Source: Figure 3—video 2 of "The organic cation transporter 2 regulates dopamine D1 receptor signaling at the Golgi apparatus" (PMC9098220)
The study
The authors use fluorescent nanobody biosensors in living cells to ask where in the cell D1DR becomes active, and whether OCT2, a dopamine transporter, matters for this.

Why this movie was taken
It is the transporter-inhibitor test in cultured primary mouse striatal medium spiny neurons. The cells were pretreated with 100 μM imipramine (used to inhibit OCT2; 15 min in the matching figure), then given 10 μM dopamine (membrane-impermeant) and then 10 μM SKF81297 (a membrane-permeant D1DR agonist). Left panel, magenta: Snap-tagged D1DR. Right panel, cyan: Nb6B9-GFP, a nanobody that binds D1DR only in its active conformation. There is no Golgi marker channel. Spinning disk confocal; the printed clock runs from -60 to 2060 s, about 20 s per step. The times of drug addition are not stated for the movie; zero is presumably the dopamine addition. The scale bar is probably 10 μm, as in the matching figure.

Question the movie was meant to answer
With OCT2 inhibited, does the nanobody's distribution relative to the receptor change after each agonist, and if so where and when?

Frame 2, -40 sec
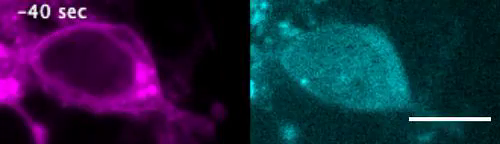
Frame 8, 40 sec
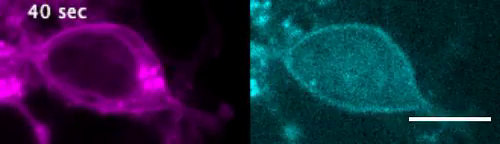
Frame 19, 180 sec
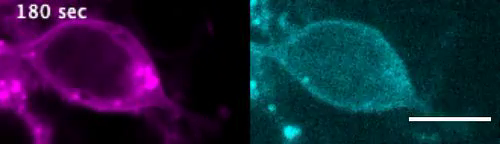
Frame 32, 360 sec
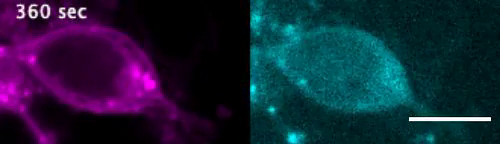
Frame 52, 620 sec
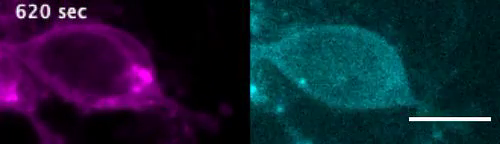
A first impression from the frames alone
Dopamine activates internal D1DR only transiently despite imipramine. Seen: Nb6B9-GFP leaves the cluster at 0 s, returns from about 80 s, follows the receptor lumps by 140-180 s, peaks at about 260-340 s and loses most of its gain by 540-620 s, while dense receptor remains. Known: dopamine does not readily cross membranes, and imipramine is used here to block OCT2, so little internal recruitment was expected. Inference: block may be incomplete, another carrier may admit a limited amount of dopamine that is then broken down, or endosomes may carry active receptor inward. The prompt SKF81297 response at the same place shows that competent receptor and nanobody were still available, so a supply-limited pulse fits better than lasting desensitization. It is one cell, and focus drifts.

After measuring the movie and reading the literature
Brief internal receptor signal despite a transporter blocker
In both movies of imipramine-treated cells (one neuron, one HeLa cell), dopamine drew the active-receptor sensor to the internal receptor store for a few minutes before much of the signal faded; what causes the rise or the fading was not tested.

What was not tested comes first: nothing in these movies separates dopamine entry from receptor traffic, no movie combines imipramine with an endocytosis or monoamine oxidase inhibitor, and the neuron has no Golgi marker.

Dopamine should not cross membranes, and imipramine is used here to shut OCT2. The first reader saw the active-receptor nanobody visit the internal receptor cluster anyway and then fade. The pixels agree. Cluster/nucleus nanobody drops from 1.38 to 1.06 as probe moves to the surface, climbs to 2.34 at 240-340 s and is 1.66 by 540-620 s. Cluster against neighbouring cytoplasm goes 1.08, 1.57, 1.32; fine texture 0.10, 0.37, 0.16. Half to three quarters of the gain is lost. The area was already bright before dopamine, and one late frame (860 s) matches as well as the peak, so the pulse is real but not clean.

The second imipramine movie, HeLa with a Golgi marker, does the same: Golgi/cytoplasm 0.99, 1.36 at about 280-300 s, then about 1.1, with marker correlation rising to 0.54 and returning to about zero. That is 2 of 2 cells. Against generality, the paper's HeLa means stay at or below zero, and an OCT2-knockdown cell shows no pulse by eye (unscored).

Untreated cells matter for the fading. The one untreated neuron also rises and falls, larger and more slowly (2.17 at 420 s, 1.43 by 940 s), though nanobody divided by receptor barely falls. The one untreated HeLa cell does not fade. Fading therefore cannot be read as a limited supply under imipramine.

The source is open. Overlap with the Golgi marker favours residual entry. Surface receptor loss within three minutes, earlier receptor-linked signal outside the cluster, and a rise of interior match in HEK cells said to lack OCT2 favour inward traffic. The paper's dynamin-inhibitor test was without imipramine. SKF81297 excludes total, not partial, desensitization.

The paper states that imipramine inhibits Golgi activation. Fig. 3b shows this cell at 120 and 600 s, missing the peak; the Fig. 3c mean shows a weak rise to about 15 and a return to about 2, undiscussed. The main conclusion, a large reduction, stands. This is a modest, partly plotted residual whose cause needs imipramine combined with dynamin or monoamine oxidase inhibition in Golgi-marked neurons.

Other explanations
1. Active receptor carried inward by endocytosis, about 35%. For: surface receptor falls 125 -> 76 by 160-220 s while the cluster is unchanged; receptor-nanobody match outside the cluster peaks (r 0.58 at 160-220 s) before the cluster signal; surface nanobody gone by 260 s. HEK293, said to lack OCT2, also gains interior match (r about 0 -> 0.4, later 0.6), so such match can arise without OCT2. Against: overlap with the Golgi marker in HeLa; Golgi activation persists with Dyngo-4a without imipramine. Bleaching or focus may add to the surface loss.
2. Nanobody freed from the surface returning to thick cytoplasm, plus focus, about 20% as main cause and probably a contributor. For: surface loss and cluster gain coincide; the area was bright beforehand. Against: excess over neighbouring cytoplasm; negative Golgi texture before the HeLa pulse and about zero after it.
3. Desensitization as the reason for fading. Total loss of response is excluded by SKF (3.23). Partial desensitization to dopamine is not: SKF is a different, permeant agonist. Supply limitation and desensitization are not separated.
4. Frame, splice or saturation artefact: unlikely.

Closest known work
Nearest opened: PMC9098220 (source paper), Fig. 3c imipramine mean with a small residual rise and fall. Left as new: its size and timing in single cells (2 of 2), a matching event on the Golgi marker in HeLa, and the fade in the untreated neuron.
PMC9288959 (opened): in cardiomyocytes OCT3 and MAO-A together set intracellular beta1-adrenergic signalling. Same idea of entry against breakdown; different receptor, organelle, transporter and readout; no pulse surviving a blocker in the passages read.
PMC6726460 (listing only): Golgi beta1-adrenergic receptors in cardiac myocytes. PMC5292661 (listing only): mouse Oct2, Oct3 and Pmat kinetics.

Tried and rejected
Repeated or spliced frames (splice follows the pulse). Whole-panel gain change (background flat). Focus as sole cause in the neuron (receptor texture steady; not checked in HeLa). A pulse unique to imipramine (the untreated neuron also rises and falls). Failed or contrary measures: knockdown movie, positive control failed, no score. HEK: Golgi-marker ratio 1.42 -> about 1.1 -> 1.4 (script split the panels correctly at 400 px), while the interior measure drifted 0.96 -> 1.3-1.5, so HEK is ambiguous as a negative control. In the untreated neuron nanobody divided by receptor stays near 0.73-0.82 late, so by that measure there is little fall.

